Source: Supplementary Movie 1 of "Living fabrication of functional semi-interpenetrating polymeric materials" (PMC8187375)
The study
The authors enclose engineered E. coli in microcapsules of cross-linked chitosan. The bacteria carry a circuit designed to make some of them lyse at high density and release protein monomers. Monomers carrying SpyTags can bond covalently to monomers carrying SpyCatchers, which is meant to build a second polymer inside the capsule.

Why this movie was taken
It is the control of a pair. The capsules hold two mixed E. coli MC4100Z1 strains, one making a two-SpyTag monomer fused to mCherry (T2-mCherry) and one making a three-SpyTag monomer (T3). There is no SpyCatcher partner; the companion movie uses one. Capsules are in M9 medium with 1 mM IPTG to induce the monomers. Single panel, apparently transmitted light overlaid with red fluorescence; red reports mCherry. The round objects are the capsules. Inverted microscope, 10x objective. The printed clock runs from 0 to 48 h over 145 frames, about 20 min apart if evenly spaced. No scale bar in the frames.

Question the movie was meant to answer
Where is the mCherry signal over time, inside the capsules or in the surrounding medium, when the monomers have no bonding partner?

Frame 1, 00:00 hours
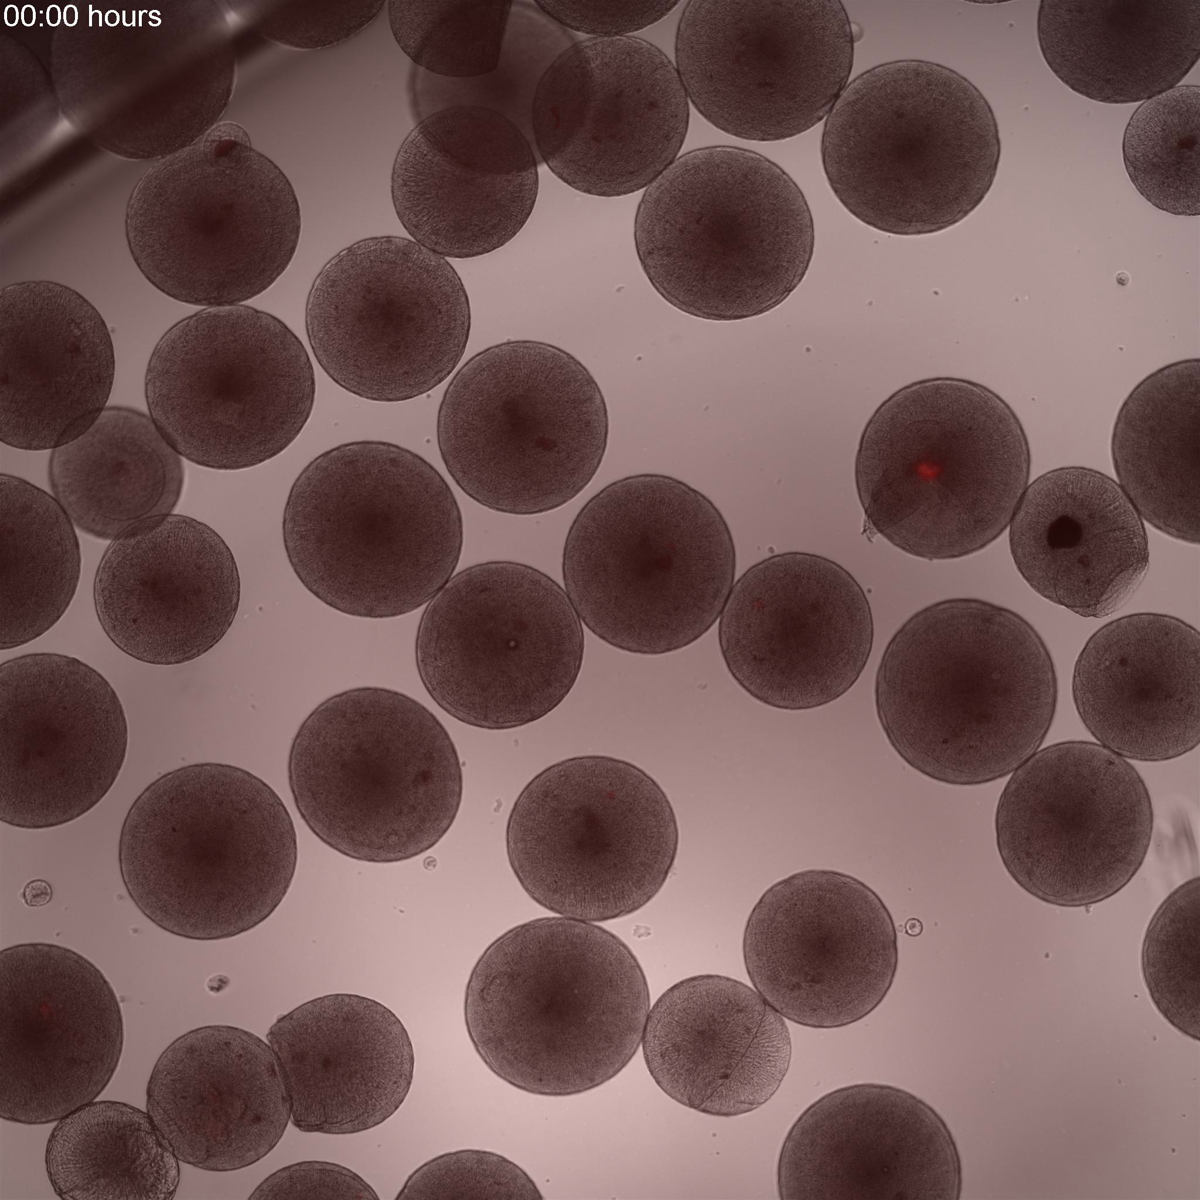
Each capsule is a porous bead of cross-linked chitosan that houses two E. coli strains: its mesh holds back whole cells, while nutrients, IPTG and, if the pores allow, released proteins can pass. IPTG induces one strain to make T2-mCherry and the other to make T3. As the confined population becomes dense, the circuit should lyse a fraction of the cells and spill these monomers, while survivors regrow and keep production going. SpyTag bonds covalently only to SpyCatcher, so monomers carrying tags alone should stay unlinked. The experiment therefore asks whether free T2-mCherry remains in the capsule or escapes into the medium.

At 0 h the population has yet to build up a detectable pool of mCherry. The capsules are mostly intact, grainy spheres, darkest at their thick centres, and they carry little red above the general tint, which the cell-free medium shares and which is therefore probably background rather than released protein. One capsule holds a compact bright spot, perhaps an early expressing clump or a fluorescent particle; a single frame cannot tell. A few capsules are creased or dented, so their chitosan may leak differently. Individual bacteria are not resolved at 10x, so growth and lysis will have to be inferred from changes in capsule texture and mCherry.

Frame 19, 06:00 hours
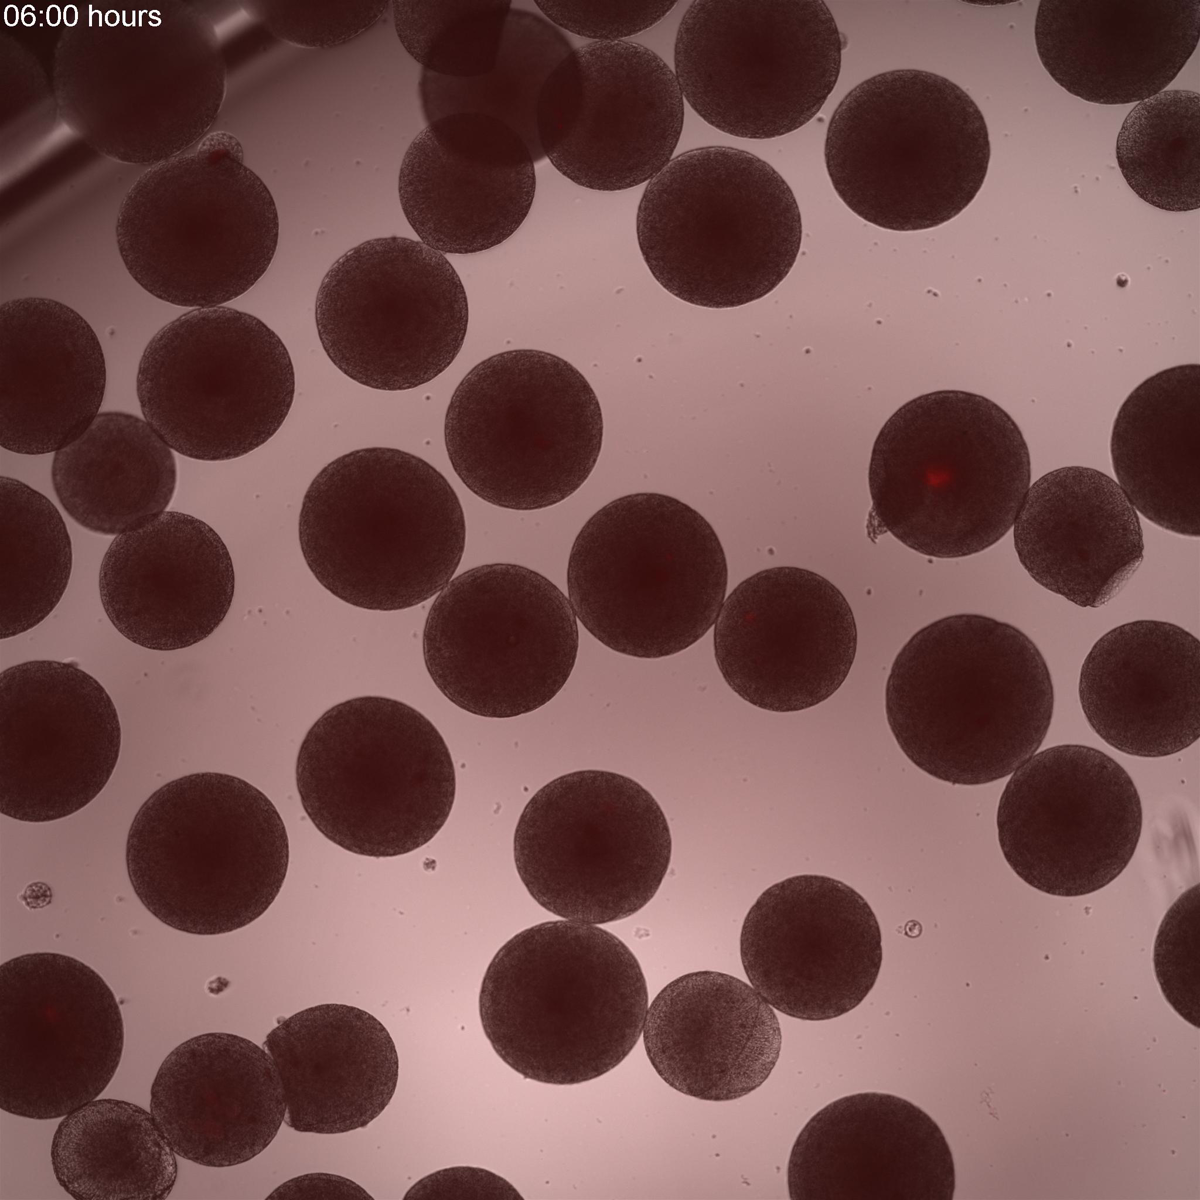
The bacteria are filling their capsules. Over the first three to four hours most capsules turn nearly opaque and their internal grain fades, as expected when dividing cells scatter more light, although the shrinking gel also packs the same material closer. The medium stays clear, so the chitosan is holding most cells in. A few small or creased capsules remain paler, perhaps because they hold or retain fewer cells. One faint thread-like clump lies outside by 6 h, possibly the first escaped cells.

T2-mCherry becomes noticeable from about 4 h, consistent with induced synthesis and slow fluorophore maturation. The signal rises over capsules and medium together and by similar amounts, so either monomer is already leaking as it is made or out-of-focus glow from the capsules reaches the gaps. Lysis cannot be told from growth here. The bright spot was present from the start and hardly grows, so it does not report the general induction.

The capsules contract from the first frames, losing about 5% of their diameter in three hours and 8% by 6 h, over a fifth of their volume. Contraction is fastest before mCherry appears, so part of it may be the gel adjusting to the medium. Chitosan networks shrink as pH rises and respond to ionic strength (PMC11767700), so medium salts and bacterial chemistry could both contribute. Shrinkage would probably squeeze out fluid and soluble protein.

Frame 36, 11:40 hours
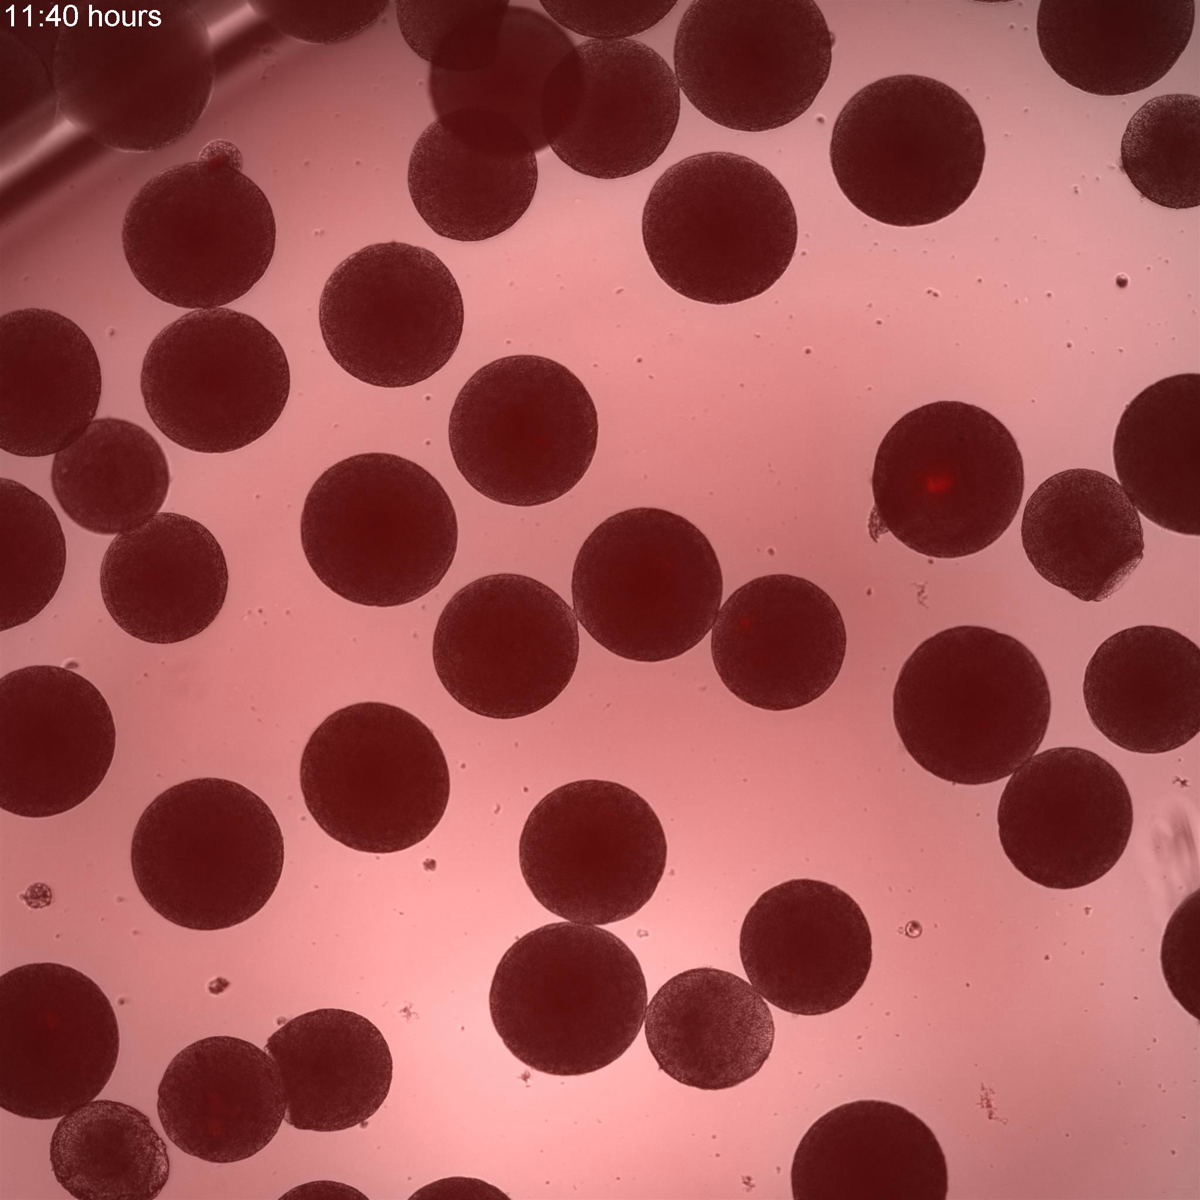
T2-mCherry is now leaving the capsules and building up in the medium. The medium reddens only slightly until about 8 h, then faster with each hour to 11:40. It reddens even far from any capsule and gains more red than the capsules do, which favours freely diffusing protein over the out-of-focus glow considered earlier. The old bright spot does not brighten in step, so a simple display gain is unlikely.

The source is probably cells lysing in the dense population: without a SpyCatcher partner, freed monomer can slip through the chitosan mesh. The capsules stay opaque and redden modestly, as expected if only a fraction lyse while survivors keep producing, though lysis itself is not resolved. A few reddish flecks appear outside, perhaps clumps of escaped bacteria, but the otherwise clear medium argues against heavy growth there.

The capsules lose another 6–7% of diameter, nearly a fifth of their volume, which probably helps expel soluble monomer.

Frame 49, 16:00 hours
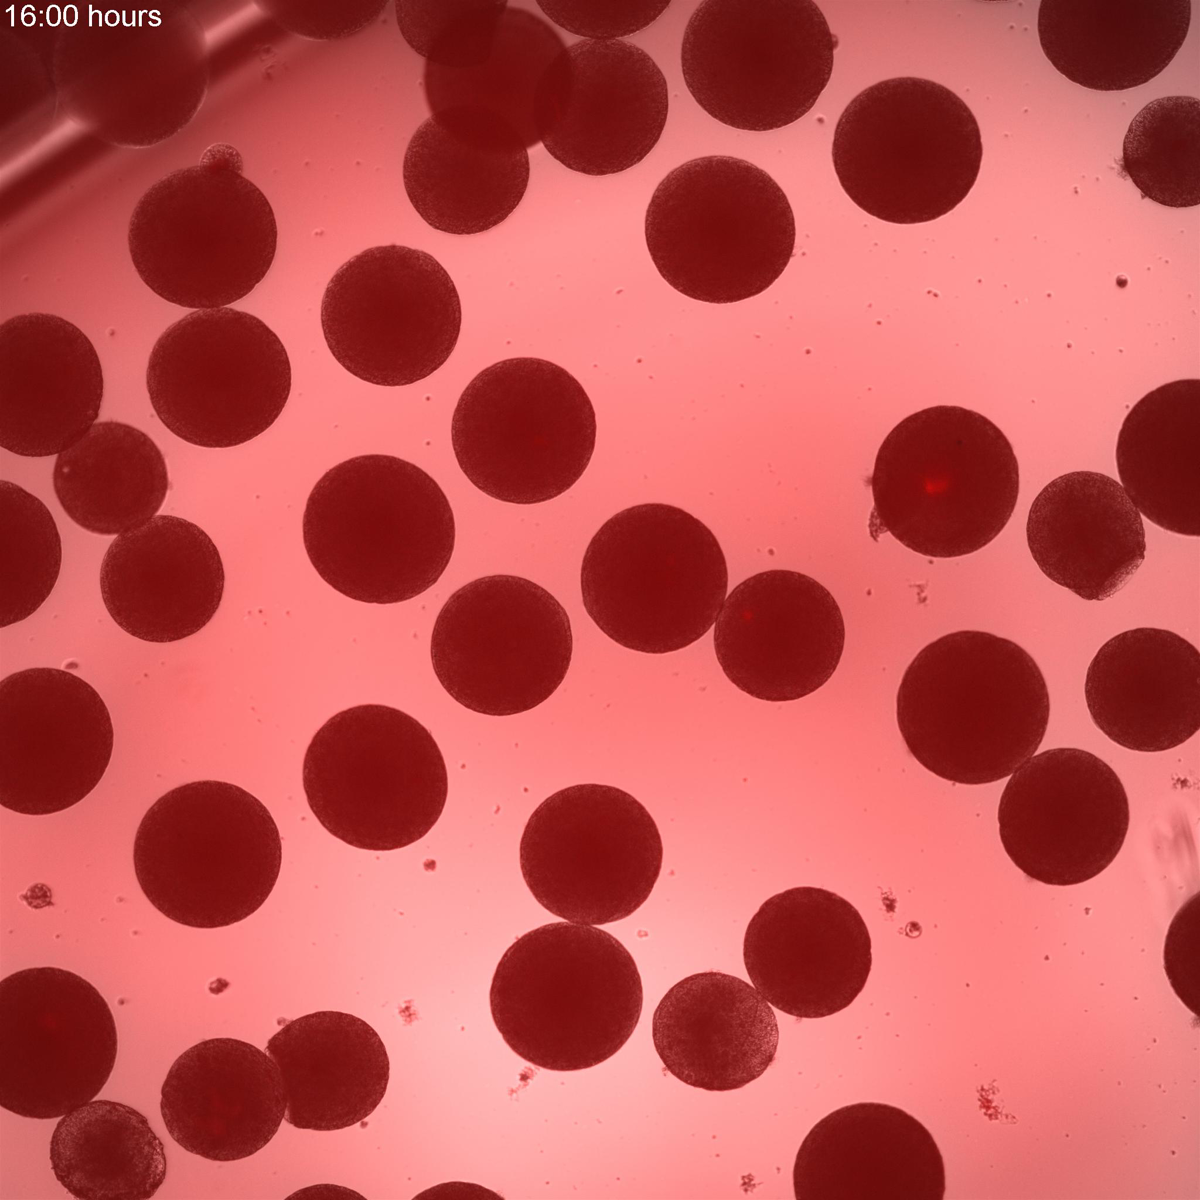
Unlinked T2-mCherry keeps accumulating in the medium, so release is sustained rather than a single burst. The medium reddens throughout; the brightest parts reach the display limit by about 14:40, but the dimmer medium near the well margin keeps rising almost as fast to 16:00, so release has not yet slowed much. Ongoing partial lysis with continued synthesis by survivors is the likely source, though neither is resolved.

The capsules also redden steadily and fairly evenly, about as fast as during the previous few hours. This could be new monomer inside, but also glow from fluorescent medium above and below them, so it is not evidence of retention. They stay opaque, so no mass loss of cells is apparent.

Contraction slows: diameters fall about 3%, less than a tenth of volume, as if the gel is nearing its limit. Release continuing at nearly full pace despite this suggests that diffusion through the mesh matters more than squeezing.

Some reddish flecks outside enlarge where they lie and another appears, perhaps escaped bacteria growing as clumps, which might add a little mCherry.

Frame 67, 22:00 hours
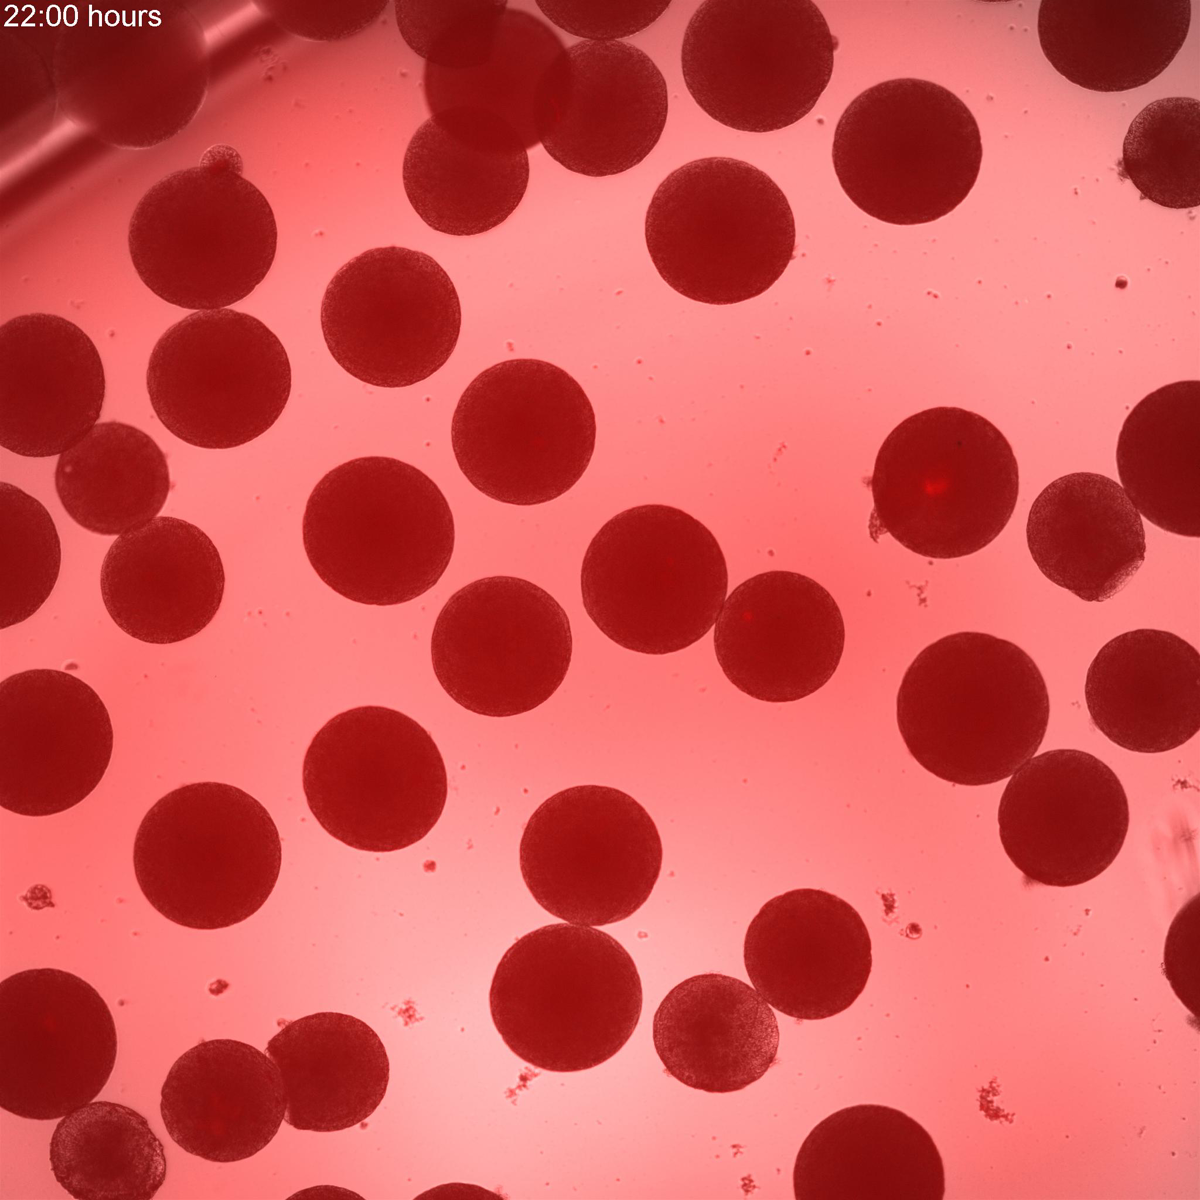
T2-mCherry keeps building up after the chitosan gel has stopped contracting. Capsule diameters level off by about 17 h at some 83% of their starting value, so squeezing cannot be driving release now, which strengthens the case for diffusion through the mesh. The rise has nevertheless slowed: over the capsules mCherry climbs at about half its earlier rate, and the dimmer medium toward the well margin, which is below the display limit, slows at least as much. Either less monomer is being made and freed, or the end of contraction has removed a contribution from squeezing.

The capsules redden gradually and fairly evenly, with no burst. Survivors are probably still making monomer while some cells lyse, though slow mCherry maturation could add signal without new synthesis. Because fluorescent medium surrounds each capsule, its glow may contribute, and the reddening still does not show retention. The capsules stay opaque, consistent with a maintained cell mass, although debris would also scatter light.

From about 17–18 h a fuzzy patch emerges at the rim of one capsule and enlarges in place, perhaps bacteria growing out through a weak point. Some flecks outside spread slightly and a few small ones appear, possibly escaped bacteria, but the medium remains largely clear.

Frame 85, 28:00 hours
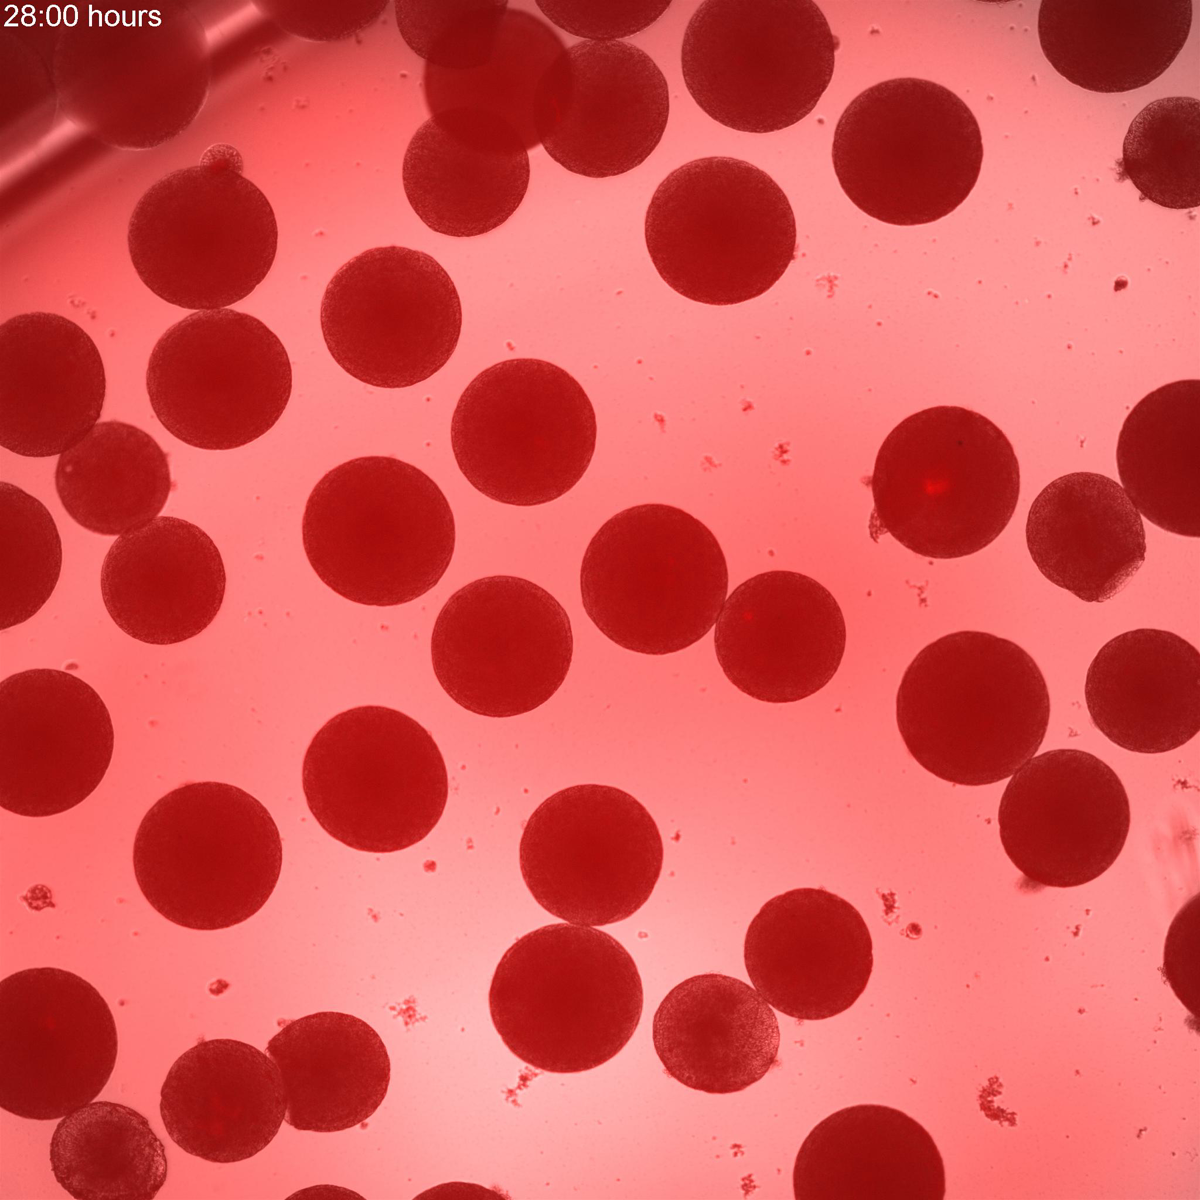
T2-mCherry is still accumulating, but more slowly, as if the encapsulated culture is approaching a plateau. Over these six hours mCherry over the capsules rises at a little over half the preceding rate, gradually and without bursts. The brightest medium sits at the display limit and cannot show a gain, but the dimmer medium near the well margin still reddens slightly, so release is probably continuing. Nutrient depletion in M9 would be a plausible brake on synthesis and on the regrowth that replaces lysed cells, but neither is resolved.

The chitosan gel reverses direction and begins to widen. The gain is only about 0.7% of diameter, but every capsule followed shares it, while settled flecks between them keep their spacing, so it is a real swelling. A slow change in medium chemistry or pressure from the contents could cause it. The capsules stay opaque and intact, so they have not visibly emptied or ruptured.

Outside, several small flecks between capsules enlarge where they lie, and new ones appear. Growth in place favours microcolonies of escaped bacteria over drifting debris, though settling aggregates remain possible. The fuzzy rim patch on one capsule also keeps enlarging, so that capsule may be a source of escapees. Some older clumps hardly grow, and the medium stays largely clear, so these colonies are probably a minor mCherry source.

